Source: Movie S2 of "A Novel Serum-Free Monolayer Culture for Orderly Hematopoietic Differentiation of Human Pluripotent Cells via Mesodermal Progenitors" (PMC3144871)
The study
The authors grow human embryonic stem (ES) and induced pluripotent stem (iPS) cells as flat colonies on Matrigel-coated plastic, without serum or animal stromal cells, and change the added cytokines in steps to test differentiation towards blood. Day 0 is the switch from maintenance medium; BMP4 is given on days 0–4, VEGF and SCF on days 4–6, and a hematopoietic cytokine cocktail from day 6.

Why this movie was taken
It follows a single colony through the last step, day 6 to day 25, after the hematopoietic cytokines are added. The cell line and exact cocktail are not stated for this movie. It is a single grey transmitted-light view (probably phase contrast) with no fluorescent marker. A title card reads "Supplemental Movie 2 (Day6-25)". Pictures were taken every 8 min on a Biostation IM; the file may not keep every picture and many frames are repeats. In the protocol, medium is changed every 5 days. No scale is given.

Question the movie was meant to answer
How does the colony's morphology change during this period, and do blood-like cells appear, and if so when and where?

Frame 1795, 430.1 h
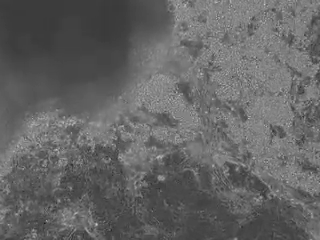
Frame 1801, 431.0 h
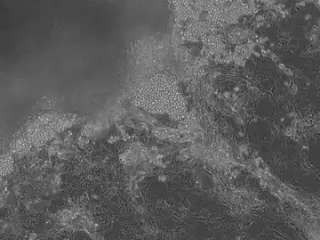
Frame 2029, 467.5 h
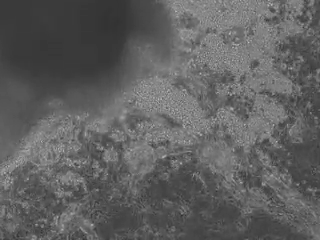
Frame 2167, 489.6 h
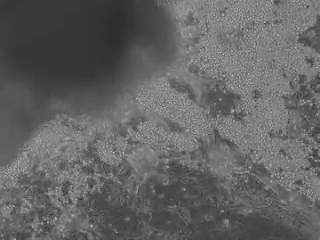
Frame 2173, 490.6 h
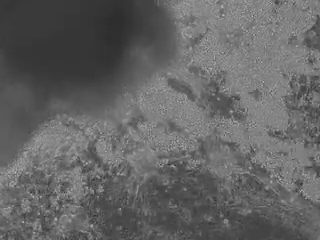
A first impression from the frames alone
Two separate wash-offs spare the same round-cell sites, and the floor is then reoccupied. Seen: at 431.0 h and by 495.7 h the carpet between core and cord is lost abruptly, while the smooth-edged pocket and the upper-margin patch keep tightly packed round cells. Clusters later reappear on the floor, densest near the upper margin. Inference: attachment or shelter varies stably across the scaffold, and the retained sites act as a reservoir. Established elsewhere: progenitors lodged beneath stromal cells form cobblestone areas that resist washing. The smooth border and uniform packing of the pocket fit that, but also fit a simple fold, a sac or a flow shadow. A repeated spatial map of retention makes random survival less likely.

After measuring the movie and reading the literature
Same blood-cell patches survive two sudden cell losses
In one stem-cell colony, the same patches beside the core kept their round cells in two of three late episodes in which loose cells were suddenly displaced, and the bare floor refilled both times, but the third episode erased the pattern and the source of the new cells was not traced.

What cannot be tested comes first: depth, flow direction, cell descent and the timing of medium changes are not recorded, so attachment, shelter and reservoir remain inferences. Only one colony is shown, and neither other movie tests it.

Late in the movie the colony is surrounded by a carpet of round, blood-like cells. Twice, between frames 1796 and 1801 and between 2171 and 2176, the carpet on the floor between core and cord disappears in a single sampled step. The field moves less than half a pixel, so cells are really lost.

The first reader's observation holds in 2 of 2 losses. Floor brightness falls from about 122 to 80-84, while the smooth-edged pocket and the patch on the upper core margin change little. Pocket texture carries across at 0.33 and 0.25, above chance (0.10-0.12); the floor drops to chance. Part of the retained sheet is therefore probably the same cells staying put.

Much of the map is distance from the core, which predicts the second loss as well as the first loss does (AUC 0.90 and 0.88). A residue repeats: agreement 0.53 at matched distance, and one sector keeps 18% both times while another at the same distance keeps 95% and 80%. A repeated flow shadow would also give this. The third late disturbance, at frame 2751, breaks the pattern: the pocket border vanishes, texture falls towards chance and matched-distance agreement is nil. Swept cells may be covering the pocket. So sparing stands at 2 of 3 late events.

The floor refills from the upper colony side outwards, sooner after the second loss (70, 125, 170 frames) than the first (130, 190, 235); the same order followed frame 1111. The upper patch is a plausible source, but other sources would look alike. For the pocket the evidence is mixed. After loss 2 the strip beside it lagged far behind the floor beyond; after loss 1 it did not, and that order fits spread from the pocket. After frame 1111, however, floor at x 250 filled before the outer pocket did.

The paper reports cobblestone-like areas in this movie, medium every five days and production to day 50; I found no account of losses or retained sites in what I read. A follow-up protocol recovers floating cells every 3-4 days, and progenitors creeping under stroma or resisting gentle washing are known. Pocket cells are not visibly phase-dark.

I conclude that the observation is sound and the explanation probably ordinary: removal of loose cells, shelter near the mound, continuing production. What is left as new is a small retention map from one colony.

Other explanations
1. Cobblestone area: pocket cells lodged under stroma resist washing (about 0.25 for the pocket, compatible with shelter). For: smooth border, uniform packing, texture kept in 2 of 2 losses; the paper reports cobblestone-like areas citing this movie. Against: pocket cells are as bright as the carpet (median 128 and 128 at frame 1796), not visibly phase-dark; no depth; pattern lost at frame 2751, where swept cells may merely cover the pocket.
2. Pocket as reservoir (about 0.12). Mixed: after loss 2 the strip beside it (x 220-239) reaches carpet brightness at 440-485 frames while the floor beyond (x 250-289) does so at 155-177, arguing against spread from the pocket. After loss 1 the strip does not lag (x 200-239 at 90-190, floor beyond 205-260), an order that fits spread from the pocket, although bright stroma in the strip confuses the threshold. So the lag is 1 of 2. Also against: after frame 1111 the floor at x 250 filled at 295, before the outer pocket (x 170-199) at 325-450, so the floor carpet first formed without a full pocket.
3. Upper patch as reservoir (about 0.35): refill order fits in 2 of 2 cycles after losses 1 and 2, but core, cells from outside the view, settling, or division of cells left on the floor would look alike; untested.
4. Fold, sac or depression: not separable from rival 1 without depth.
5. Splice, stage jump or focus change (under 0.03 as the whole cause): shift below 0.5 px, but stroma correlation also dips at loss 1 (0.85→0.38), so there is some optical change.

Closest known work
Nearest: PMC3616072 (opened, passages), modified from the same protocol; floating cells are recovered every 3-4 days, 5-6 times per course, without passage. Same refill after removal, in bulk; what is left as new here is only the site-by-site map in one colony. 
PMC3144871 (opened, source): same culture, cobblestone areas and sustained production; retention by site not reported. 
PMC4517910 (opened, passages): a blood progenitor line crawls under OP9 stroma as cobblestones, its leukaemic derivative stays on top; no wash map. 
PMC4620509 (opened, passages): two gentle washes remove non-adherent cells; about 90% of remaining adherent cells are CD34+; no site tracking. 
PMC4491576 (opened, passages): non-adherent cells counted in stroma co-culture; not close. 
PMC7160454, PMC2033390, PMC3741356, PMC11184717: openings only, leads.

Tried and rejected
Pocket area by connected component touched the window edge in every frame, so it is reported only as a contrary value. Brightness threshold counts stromal strip and cord as carpet, so strip fill fractions in a check were not used and kymographs replaced them, with the same weakness reduced, not removed. Texture correlation without a chance control was replaced by a check. Comparing the frame-1106 map with later ones (matched-distance 0.33, 0.23 and -0.24) is weakened by colony growth and an out-of-focus frame. My earlier claim that the strip stayed dark while the floor refilled was true for loss 2 only and is narrowed. Phase-dark versus phase-bright could not be resolved.

